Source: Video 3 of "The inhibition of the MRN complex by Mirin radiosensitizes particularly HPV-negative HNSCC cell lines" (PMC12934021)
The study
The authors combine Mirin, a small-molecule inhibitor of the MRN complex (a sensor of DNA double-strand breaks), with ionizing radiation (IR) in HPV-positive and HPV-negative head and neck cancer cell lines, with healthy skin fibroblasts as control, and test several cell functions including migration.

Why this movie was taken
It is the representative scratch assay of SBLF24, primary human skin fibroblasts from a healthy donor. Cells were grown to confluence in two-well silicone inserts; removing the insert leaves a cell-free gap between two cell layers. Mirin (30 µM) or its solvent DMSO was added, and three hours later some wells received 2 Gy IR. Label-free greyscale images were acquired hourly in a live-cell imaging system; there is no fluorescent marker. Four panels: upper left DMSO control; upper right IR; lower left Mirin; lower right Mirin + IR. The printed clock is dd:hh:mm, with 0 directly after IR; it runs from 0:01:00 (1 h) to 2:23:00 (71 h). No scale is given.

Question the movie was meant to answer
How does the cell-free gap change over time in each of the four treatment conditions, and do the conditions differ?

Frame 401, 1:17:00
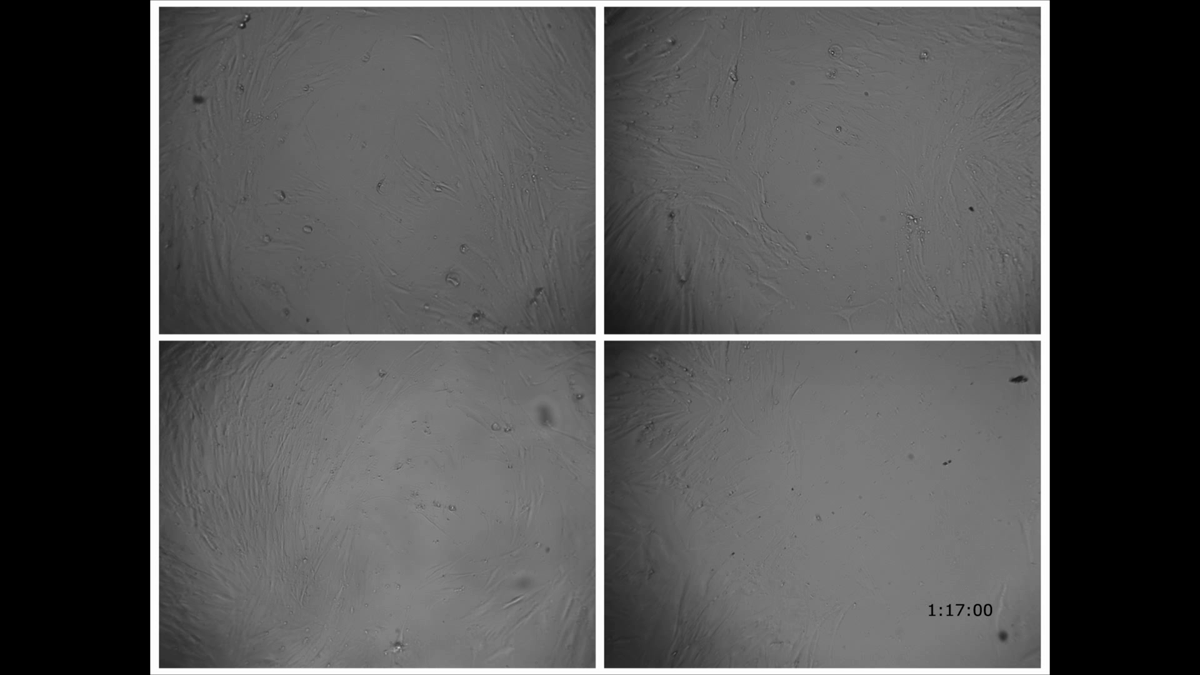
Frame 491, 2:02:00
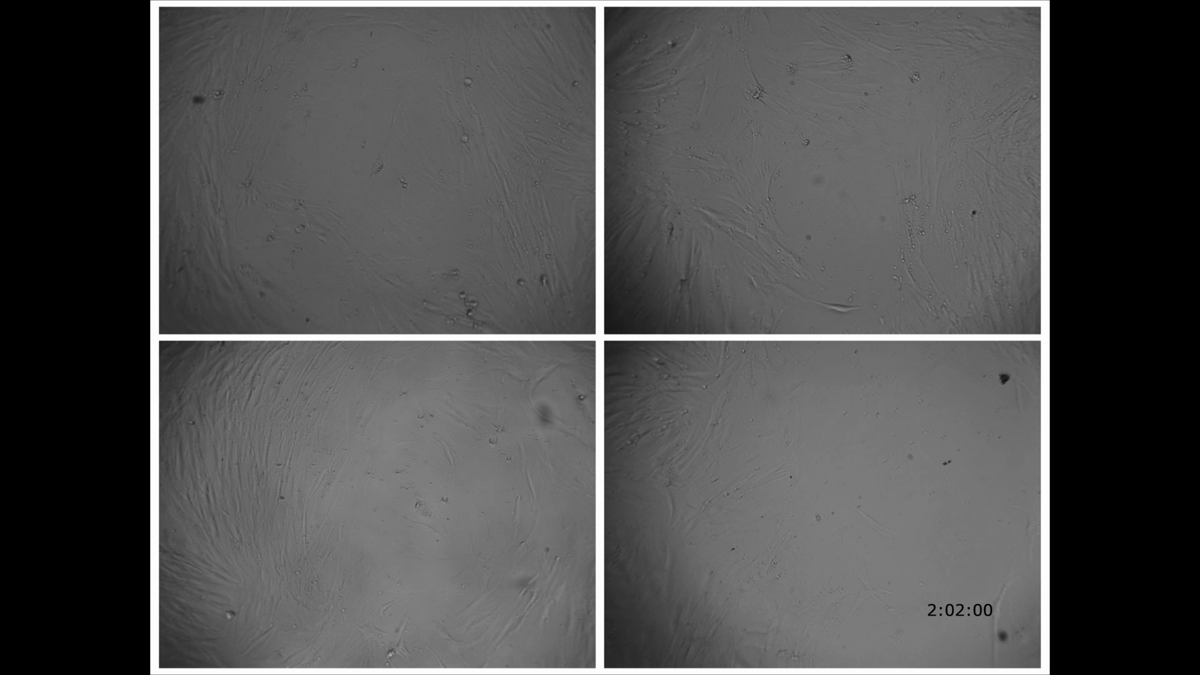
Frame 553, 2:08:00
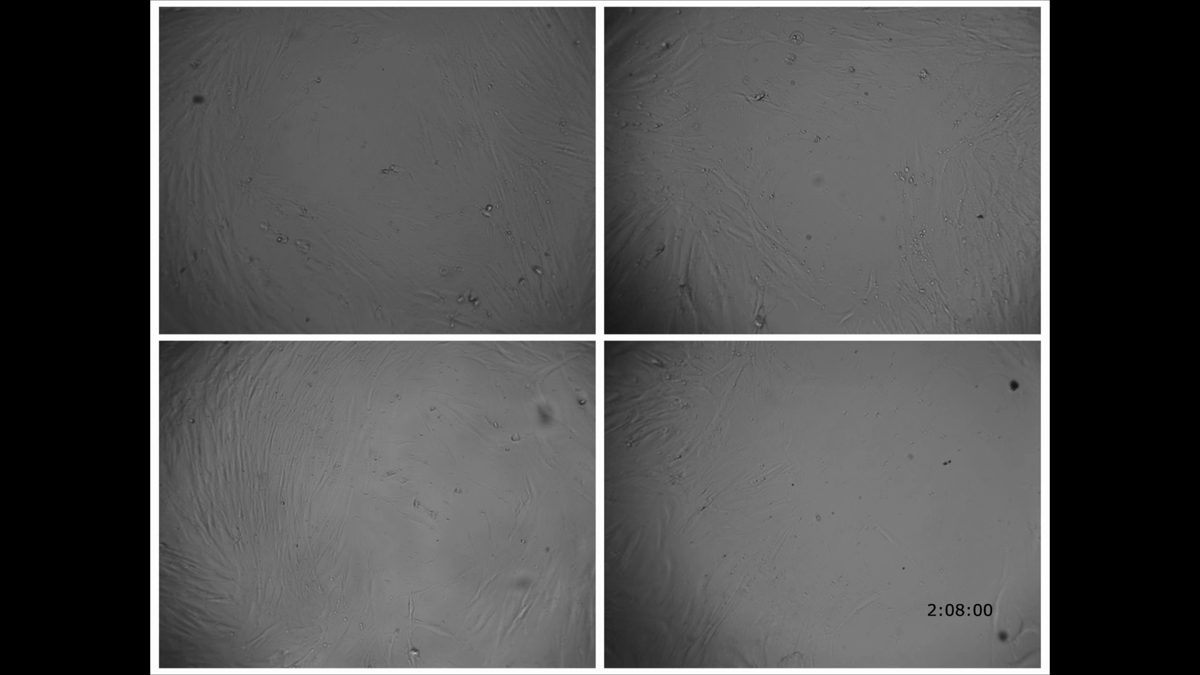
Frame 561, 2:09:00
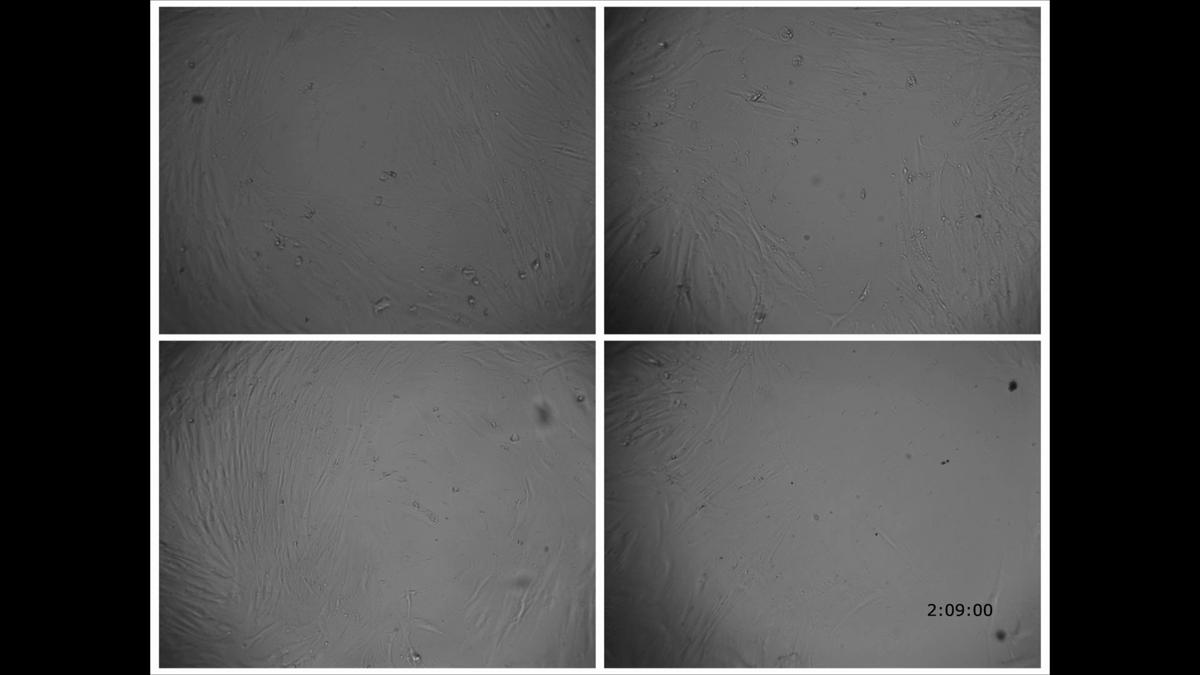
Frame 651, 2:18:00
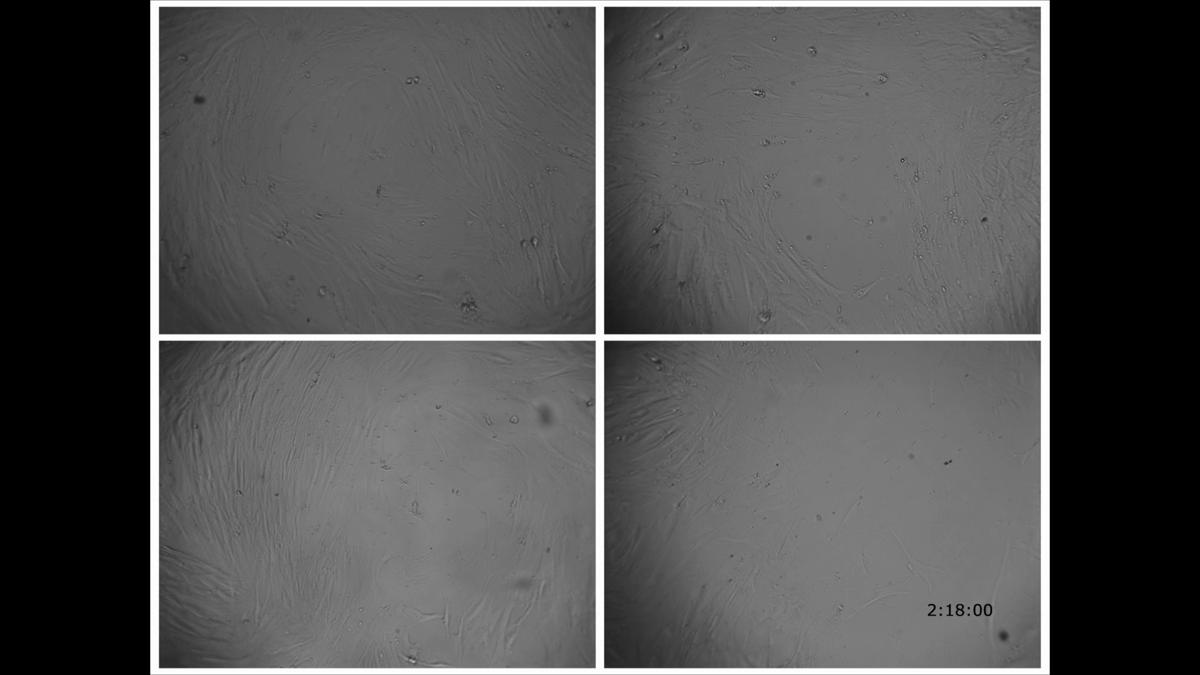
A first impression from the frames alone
Control fibroblasts organise a ring around the last open pocket, like a nematic layer around a defect core. Seen: from about 41 h, and most clearly at 66 to 71 h, elongated cells curve around a rounded pocket, while a loose diagonal stream crosses the lower gap toward the dense side. Known: confluent fibroblast layers behave as nematics with orientation defects. Inference: a tangential ring could send crawling around the hole rather than into it, so late closure may depend on local orientation as much as speed. The notes mention curling and contact guidance but do not test whether tangential alignment predicts the place of slowest closure.

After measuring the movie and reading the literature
Skin fibroblasts arch around the last gap
As untreated skin fibroblasts filled a gap, the long cells came to curve around the last open patch in an arch rather than a closed ring, and the hourly images gave no sign that this alignment slowed closure.

Two limits come first. Without a nuclear marker, single cells entering or circling the pocket cannot be tracked, and there is one well per condition. So the mechanism proposed by the first reader can only be tested indirectly.

What is seen: in the untreated well, long fibroblasts come to curve around the last low-texture pocket of the gap. Tangential order around it rose from about 0 at 1 h to 0.37 at 41 h and 0.64 at 71 h, and synthetic patterns were read correctly. Vignetting and compression blocks existed at 1 h, when order was absent. A stricter rim test was positive in 7 of 8 sampled hours at 41-55 h but only 6 of 14 at 56-69 h, so the rim order is real but uneven.

It is not a ring. At 57-71 h the field makes a half turn on 54 of 60 outer loops and a full turn on none; close to the pocket a full turn appears on 2 of 30. The right side is poorly tangential (0.23 at 71 h). The form is an arch above a transverse stream. The pocket is partly covered by faint cells.

Other wells: rim order is present in irradiated cells (13 of 14 late hours), weak in Mirin (4 of 14) and absent in Mirin + IR (1 of 14); the clean half-turn is seen only in the control. The carcinoma movies cannot test it.

Does alignment slow closure? Inward motion did not follow alignment: the correlation was negative in 7 of 15 late hours (p 0.98), where a 0.5 px/h difference would have been detected and 0.25 would not. Edge advance was not slower where cells lay parallel, and strong arch texture moved inward (threshold-dependent). On the other side, strongly tangential patches were slightly slower on average in both periods, within error, and the least tangential sector moved fastest, noisily. The idea is unsupported, with a small effect left open.

The ordinary account, contact alignment plus a shrinking rim, is inference. Cells beside the control gap were parallel from the start, so the last pocket and parallel cells are expected together.

The source paper measures only residual area; Figs 1 and 5 and the supplement show no fibroblast orientation. The nearest paper opened, PMC4799373, already reports circumferential alignment and tangential migration at a fibroblast wound rim that still closes. What is left as new is a half-turn arch in one flat scratch, a modest new case of a known kind.

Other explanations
A. A tangential ring redirects crawling and slows closure (first reader): about 12%, not excluded as a small effect. For: bottom-right, the least tangential sector, moved inward fastest, though noisily; tangential sectors right, bottom and top-right were still. Against: no hour-by-hour correlation at a sensitivity of 0.5 px/h, edge advance not slower where parallel, arch texture advances. Last pocket and parallel cells are expected together because the insert edges already carried parallel cells.

B. Stable +1 nematic defect with the pocket as core: about 5%. For: +1 on 2 of 30 inner loops. Against: 0 of 60 outer loops +1, 54 of 60 +1/2.

C. Optical or compression artefact: about 8%. For: blocks and contour bands, low central contrast hides thin cells and exaggerates the pocket. Against: order absent early with the same optics, individual curved cells visible.

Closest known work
PMC4799373 (opened, passages read), nearest: NIH-3T3 fibroblasts at a wound in collagen microtissue align circumferentially and migrate tangentially in both directions while the gap closes at a constant rate; they assemble fibronectin that lets cells enter. Same: rim-parallel fibroblasts around a hole that still closes. Differs: 3D cut tissue, murine cells; the passages read report no winding number.

PMC10372565 (opened, passages read): 3T6 fibroblasts on ridged +1 patterns move mainly azimuthally with no net inward flow. Same: circling around a +1 pattern. Differs: imposed pattern, no hole.

PMC3764044 (opened, search words gave no passage; abstract): pore geometry organises cells during filling.

Abstracts only: PMC8767198, boundary sets spindle-cell alignment and defect positions; PMC8478414, confined rat fibroblasts can align radially at a boundary, a counter-case.

Left as new: a half-turn arch around the last pocket of a flat scratch, in one well.

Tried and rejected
Lightly smoothed winding was unstable (phase steps up to 3 rad); heavier smoothing used. Arc correlation for arch displacement was weak (r 0.25-0.42, shifts -2 to +0.5 px per hour). Single-image texture could not separate open from covered centre. Top-sector block matching was too sparse (0.55 +- 0.55 px/h, 7 hours). The first version of the count test returned no output and was rerun in shorter form. My earlier single-hour statement that Mirin shows rim order was too strong: 4 of 14 hours.

